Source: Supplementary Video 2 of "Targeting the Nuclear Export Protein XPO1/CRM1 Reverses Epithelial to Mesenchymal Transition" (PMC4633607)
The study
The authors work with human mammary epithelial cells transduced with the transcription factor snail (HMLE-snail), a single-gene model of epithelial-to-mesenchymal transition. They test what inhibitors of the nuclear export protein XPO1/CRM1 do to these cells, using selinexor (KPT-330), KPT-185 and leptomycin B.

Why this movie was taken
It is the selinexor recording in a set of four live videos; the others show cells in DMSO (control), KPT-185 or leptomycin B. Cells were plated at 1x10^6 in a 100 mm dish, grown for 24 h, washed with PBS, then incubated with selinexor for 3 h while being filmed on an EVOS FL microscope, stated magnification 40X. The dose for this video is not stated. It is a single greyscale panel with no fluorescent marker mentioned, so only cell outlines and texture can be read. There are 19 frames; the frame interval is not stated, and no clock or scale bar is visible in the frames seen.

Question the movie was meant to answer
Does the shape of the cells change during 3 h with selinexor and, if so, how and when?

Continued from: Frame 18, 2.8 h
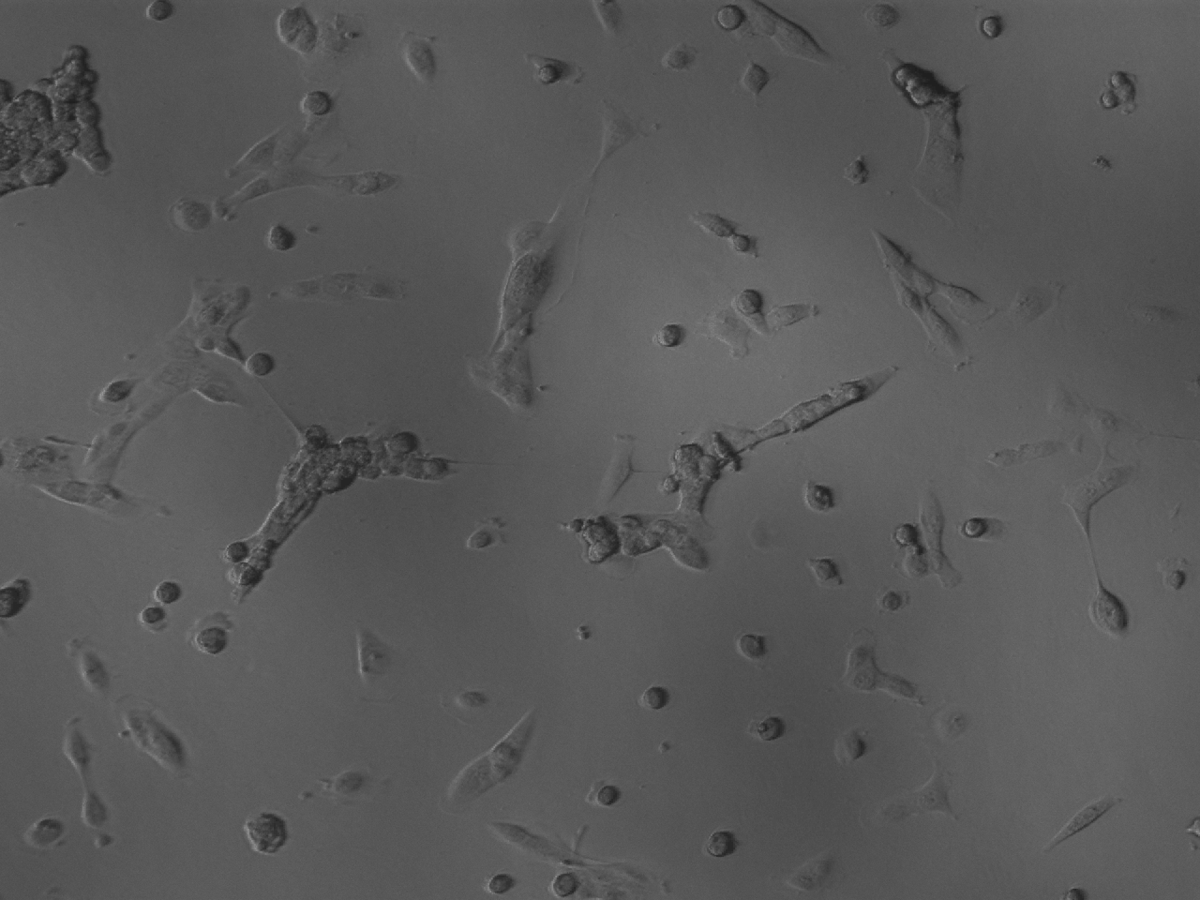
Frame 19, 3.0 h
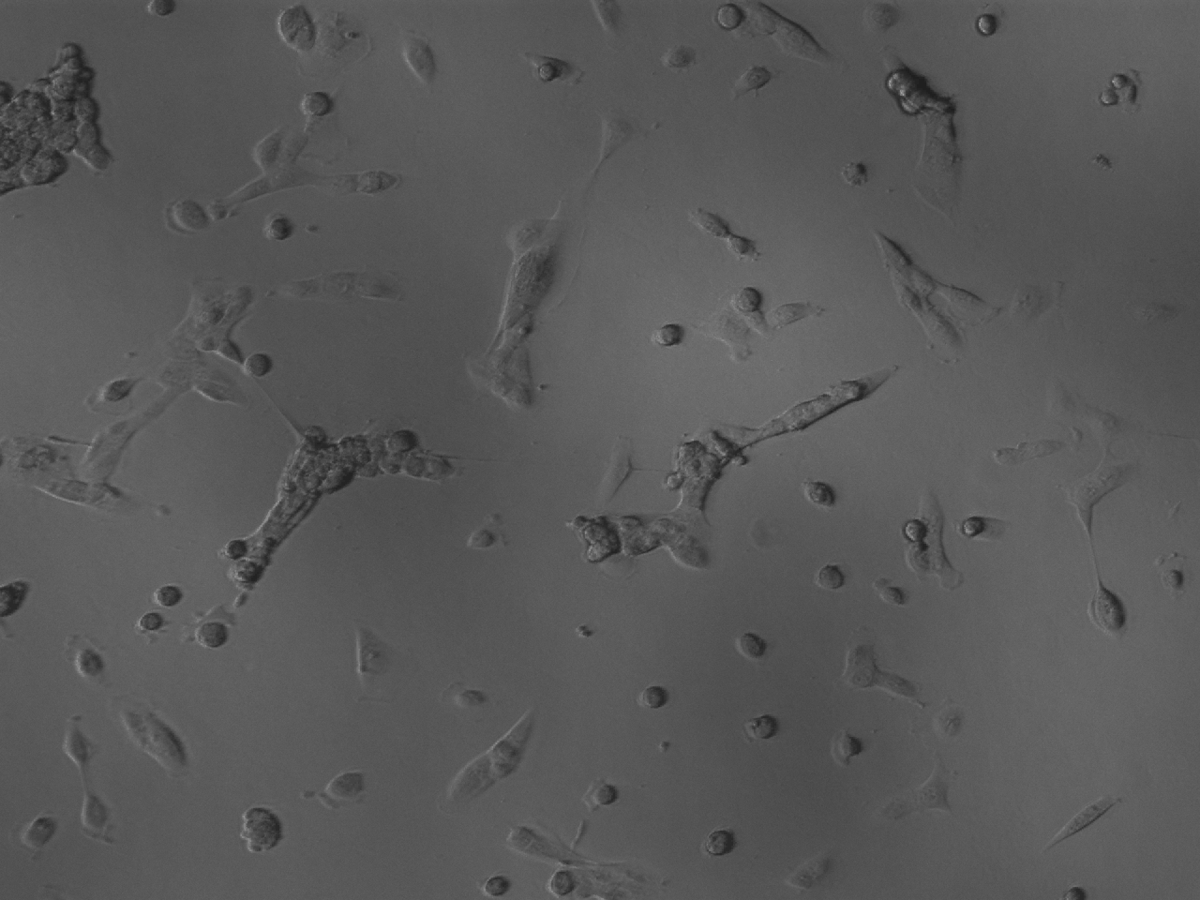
No further major cord breaks, but the cells have not come to rest: their shapes change about as much in this interval as in those before it. Where the central bridge recoiled, the right-hand group has kept its sloping cord and fine side thread. Its bleb-like lumps look slightly smoother and more closely packed, as expected if cortical tension is settling there. At the tip of the clump's lower leg, a small piece has separated and been left on the dish, probably a shed fragment of a retracting cell.

Single cells still go both ways. In the upper-left branched group, one long flat cell drew in to a short oval, and a spindle near the left edge rounded. Meanwhile, the round partner of a bipolar cell grew small points, another round cell became spindle-shaped, and the giant cell kept its long process. A large granular cell near the bottom became more deeply lobed, probably through cortical contraction or injury.

Over the movie, the population became shorter and its network more fragmented, with the largest step in the first ten minutes or so, but no epithelial sheet formed. The DMSO cells stay spread and linked, whereas those in KPT-185 and leptomycin B also retract early, so XPO1 inhibition is the likeliest cause; one field per condition is not proof.

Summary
Snail-driven mammary epithelial cells behave as a loosely linked mesenchymal population: actin protrusion spreads them, matrix adhesions anchor them, and contraction, probably actomyosin, loads the cords joining them. At 0.0 h most cells were long, branched and thinly spread. By 0.2 h many had retracted, and by 0.5 h flat overlapping cells had gathered into taut cords and many isolated cells were short or round. Tension then broke the network in steps: an anchor of the right-hand strand released by 0.7 h, the link from central clump to branched group parted around 1.0–1.2 h, the right-hand strand failed between 1.7 and 1.8 h, the corner clump's arm folded in by 2.3 h, and the central bridge, thinning at its clump end from about 2.3 h, snapped between 2.7 and 2.8 h. Contraction outweighed protrusion without abolishing it: some round cells re-spread or elongated, and the giant cell kept a process, thinner by the end. By 3.0 h compact clumps, short cords and scattered cells remained.

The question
Shape does change: the population becomes shorter, rounder and less branched through retraction, loss of thin processes and cord breakage. Cell-covered area falls by roughly 15% in the first interval and by roughly a quarter overall, so comparing 0.0 with 0.5 h shows most of the single-cell shortening; 1.3, 2.3 and 3.0 h show slower network fragmentation. Times assume even frame spacing over the 3 h. In the DMSO movie the cells stay long and linked: covered area changes by about 1% in its first interval and 6% overall, its main cords hold, and only a few cells round. KPT-185 and leptomycin B cells retract early, as here. The change therefore goes with XPO1 inhibitors rather than with washing alone. The limits are one field per condition and a DMSO movie of 13 frames against 19, with unstated intervals. The response is uneven and partly reversible. Clumps compact, but no new epithelial sheet appears, so reversal of the mesenchymal state is not shown.

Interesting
1. Retraction is front-loaded in all three inhibitor movies but not in DMSO. It could reflect rapid signalling to myosin or adhesions, or mislocalised XPO1 cargo, more readily than snail-dependent transcription. In other cells, blocking export with leptomycin B slows FBXL5-driven destruction of snail, because tagged snail must leave the nucleus to be degraded (PMC3902928), so fast snail loss is not the obvious explanation. I am confident of the timing, not the mechanism. Test: repeated fields with matched density and intervals, a pre-drug recording, an XPO1 C528S mutant, and transcription or ROCK inhibitors.

2. Sparse cords hold tension for over an hour, then fail abruptly, while some neighbouring cells stay spread; the main DMSO cords do not fail. Cell-cell links may be the weak point in places, although matrix anchors failed first elsewhere, and the inhibitor may raise tension or weaken attachment. Confidence is moderate. Test: laser cutting in drug and vehicle with myosin and paxillin reporters, and E-cadherin re-expression.

3. Neighbouring cells respond oppositely: the giant cell keeps its process and makes transient lamellae, while others round or bleb. Differences in snail level, ploidy, adhesion or XPO1 block could explain this; confidence in the variation is high, in any cause low. Test: single-cell tracking with a nuclear-export reporter, snail and DNA staining, and annexin V to separate injury from contraction.

